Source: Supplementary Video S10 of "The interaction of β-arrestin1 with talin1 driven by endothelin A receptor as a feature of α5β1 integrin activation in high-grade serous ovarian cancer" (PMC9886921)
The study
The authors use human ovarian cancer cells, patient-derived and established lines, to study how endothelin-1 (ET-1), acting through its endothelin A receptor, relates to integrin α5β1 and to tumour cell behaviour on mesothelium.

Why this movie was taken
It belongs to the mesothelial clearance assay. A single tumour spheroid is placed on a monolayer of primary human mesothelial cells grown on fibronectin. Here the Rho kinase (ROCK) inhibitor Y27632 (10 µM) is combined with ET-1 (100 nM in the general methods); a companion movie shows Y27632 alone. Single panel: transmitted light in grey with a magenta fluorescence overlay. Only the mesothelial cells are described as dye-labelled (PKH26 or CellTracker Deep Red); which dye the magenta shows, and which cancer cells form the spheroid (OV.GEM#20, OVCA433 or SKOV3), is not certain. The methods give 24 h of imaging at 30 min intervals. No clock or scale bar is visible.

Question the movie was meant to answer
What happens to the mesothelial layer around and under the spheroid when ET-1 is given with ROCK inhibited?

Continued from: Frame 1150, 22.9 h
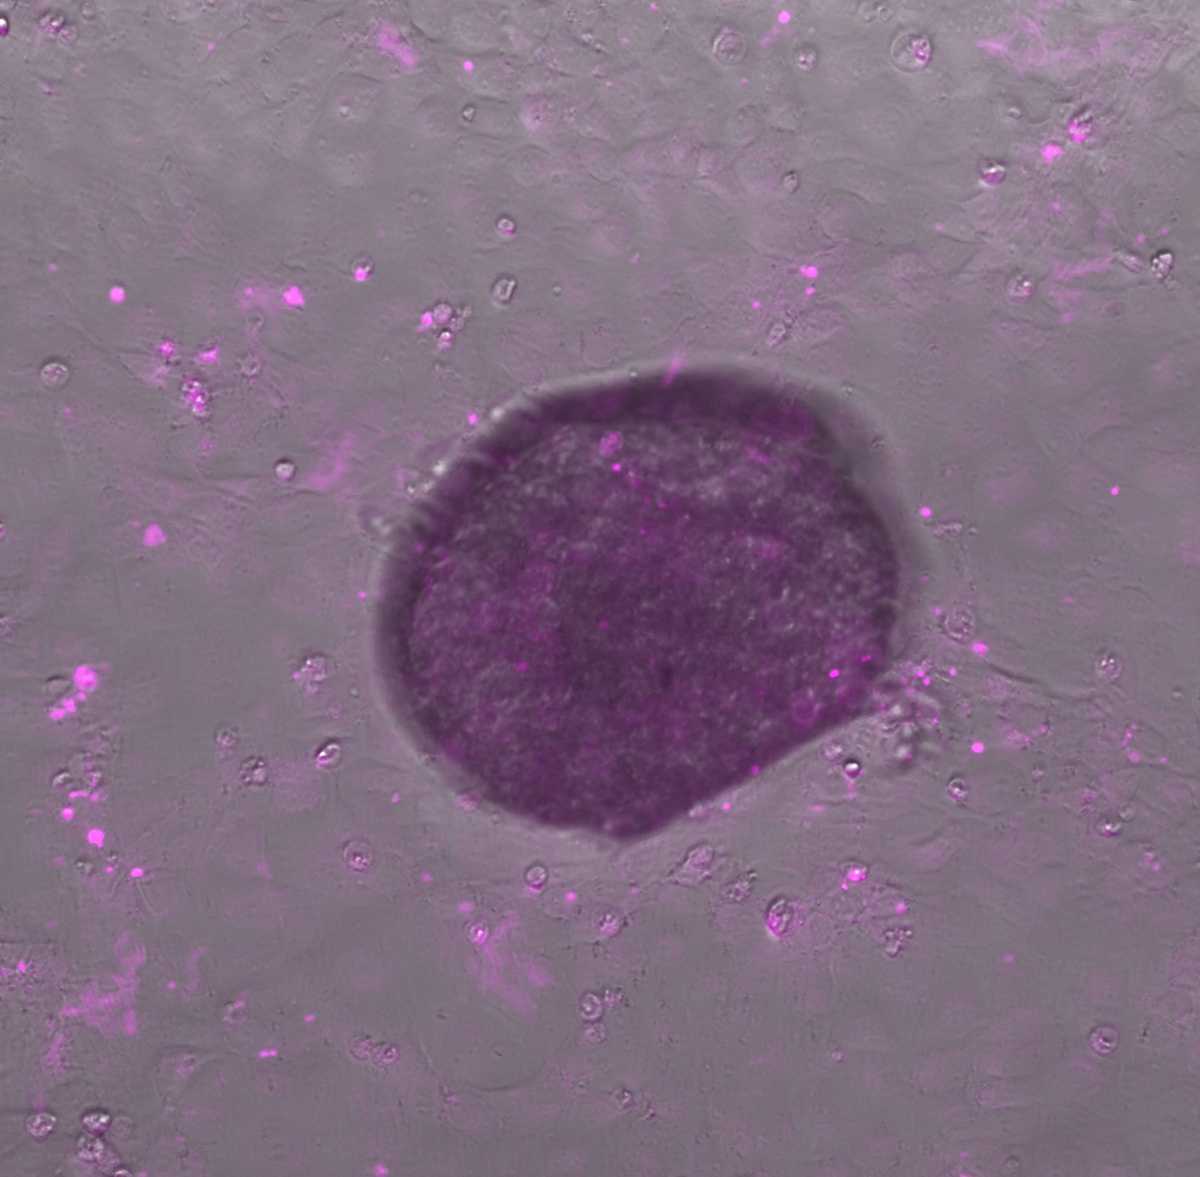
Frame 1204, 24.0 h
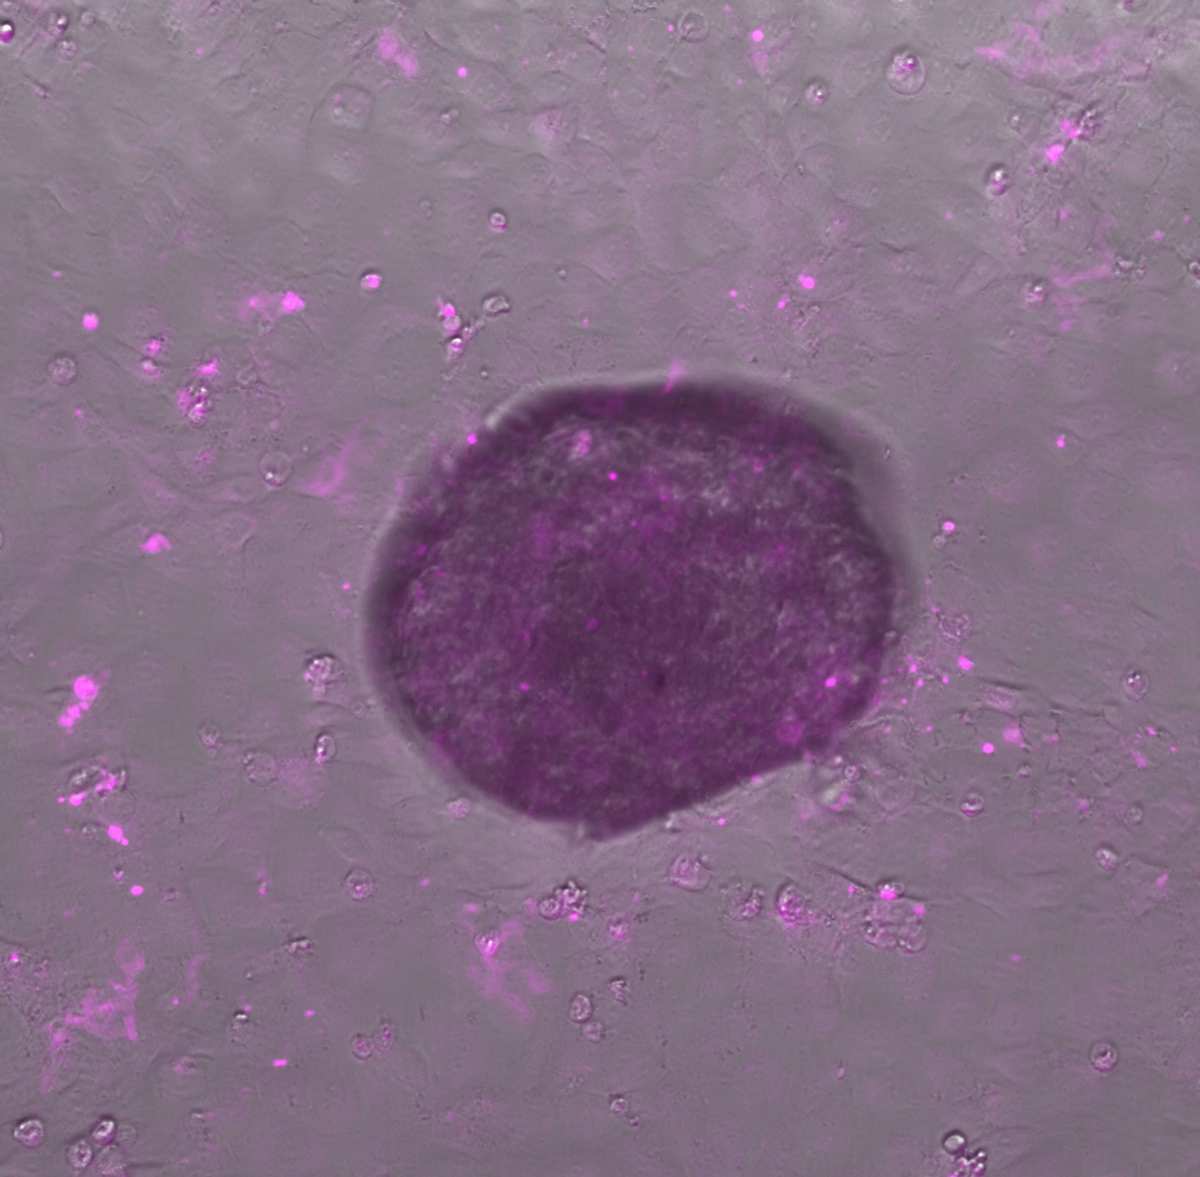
The assay ends with an opening in the mesothelium under the spheroid, still hidden from view around its edge. The label-poor patch now spans about two fifths of the spheroid's length and roughly 14 percent of its footprint. Labelled cells surround it on all sides, brightest toward the upper side, where displaced or rounded cells may be gathering. It has enlarged in each hour since it appeared, so the loss is progressive rather than a passing change of focus. Late, partial clearance fits the layer giving way slowly under weak traction, but local mesothelial death beneath the spheroid remains possible.

The sheet outside remains closed, and the spheroid neither spreads nor disperses. Its lower point blunts, its flattened lower flank fills out, and the upper-flank bulges have smoothed away. Tumour cells therefore show no visible intercalation at the margin, though any entering the hole from above would be masked.

The granular cluster at the lower flank has largely broken up into blurred refractile remnants, which weakens the 22.9 h idea of sustained inward dragging and favours loose, dying cells. New granular cells far below show that stress stayed widespread.

ET-1 with ROCK inhibited thus gave late, limited clearance here. How much the inhibitor held back requires the ET-1-alone comparison.

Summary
Ovarian tumour spheroids are thought to open the mesothelium by gripping fibronectin through α5β1 integrin and pulling with actomyosin. ROCK inhibition should weaken that pull, in both tumour cells and mesothelium. For most of this movie the spheroid stayed cohesive, kept its footprint within about 5 percent and travelled back and forth over a sheet that remained closed. It moved sideways and upward by 4.0 h, toward its lower side by 13.0 h, sideways around 16.9 h and back upward by 22.9 to 24.0 h, about a fifth of its width at most. A labelled streak under its upper margin at 0.0 h lay exposed at 10.0 and 16.9 h, then met that margin again at 22.9 h, almost unmoved. Labelled mesothelial cells filled the footprint until 19 h. From 20.0 h a label-poor patch opened beneath the spheroid's centre and grew each hour, from about 4 percent of the footprint to about 14 percent at 24.0 h. Rounded and granular cells, few at the start, became widespread by 10.0 h and persisted.

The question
With ROCK inhibited and ET-1 present, the mesothelial layer around the spheroid stayed closed, but the layer under it opened late and partly, from 20.0 to 24.0 h. Loss of cell outlines and label within a growing, sharp-edged patch supports a real hole, although the movie does not show whether those cells were pulled aside, detached or died. In the companion movies the label shows similar gaps beneath the spheroid: with ET-1 alone nearly the whole footprint ended cleared inside a bright rim, the untreated spheroid opened large holes, and Y27632 alone left smaller gaps relative to its much larger spheroid. ROCK inhibition therefore probably limits or delays ET-1-driven clearance rather than abolishing it. One spheroid per condition, with different sizes and recording lengths and some gaps present from the start, cannot prove this. The file also holds only 25 distinct images: hourly if it spans 24 h, but only 12 h in all if they were taken every 30 min.

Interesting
The hole began under the centre, not at the moving edge, and extended mainly upward and sideways as the spheroid glided upward (20.0 to 24.0 h). Weak traction summed over many hours could detach central cells, or cells pressed beneath the aggregate could die first. I am fairly sure of the opening and unsure of its cause. Traction microscopy, active β1 integrin imaging and a caspase reporter in the mesothelium would separate these.

Several irregular labelled patches outside the spheroid kept nearly the same shape and place from 0.0 to 24.0 h while rounded cells around them changed. They may be firmly anchored cells, or dye-bearing remnants on matrix. Their persistence is clear, their identity is not; nuclear, membrane and fibronectin staining would distinguish these.

Granular cells containing label became common as many compact intense bodies dispersed. Rounded cells also accumulate in the untreated, ET-1-alone and Y27632-alone movies, so they probably reflect culture, dye or imaging stress more than this drug combination. Spheroid-free cultures and cell-death reporters would test this.

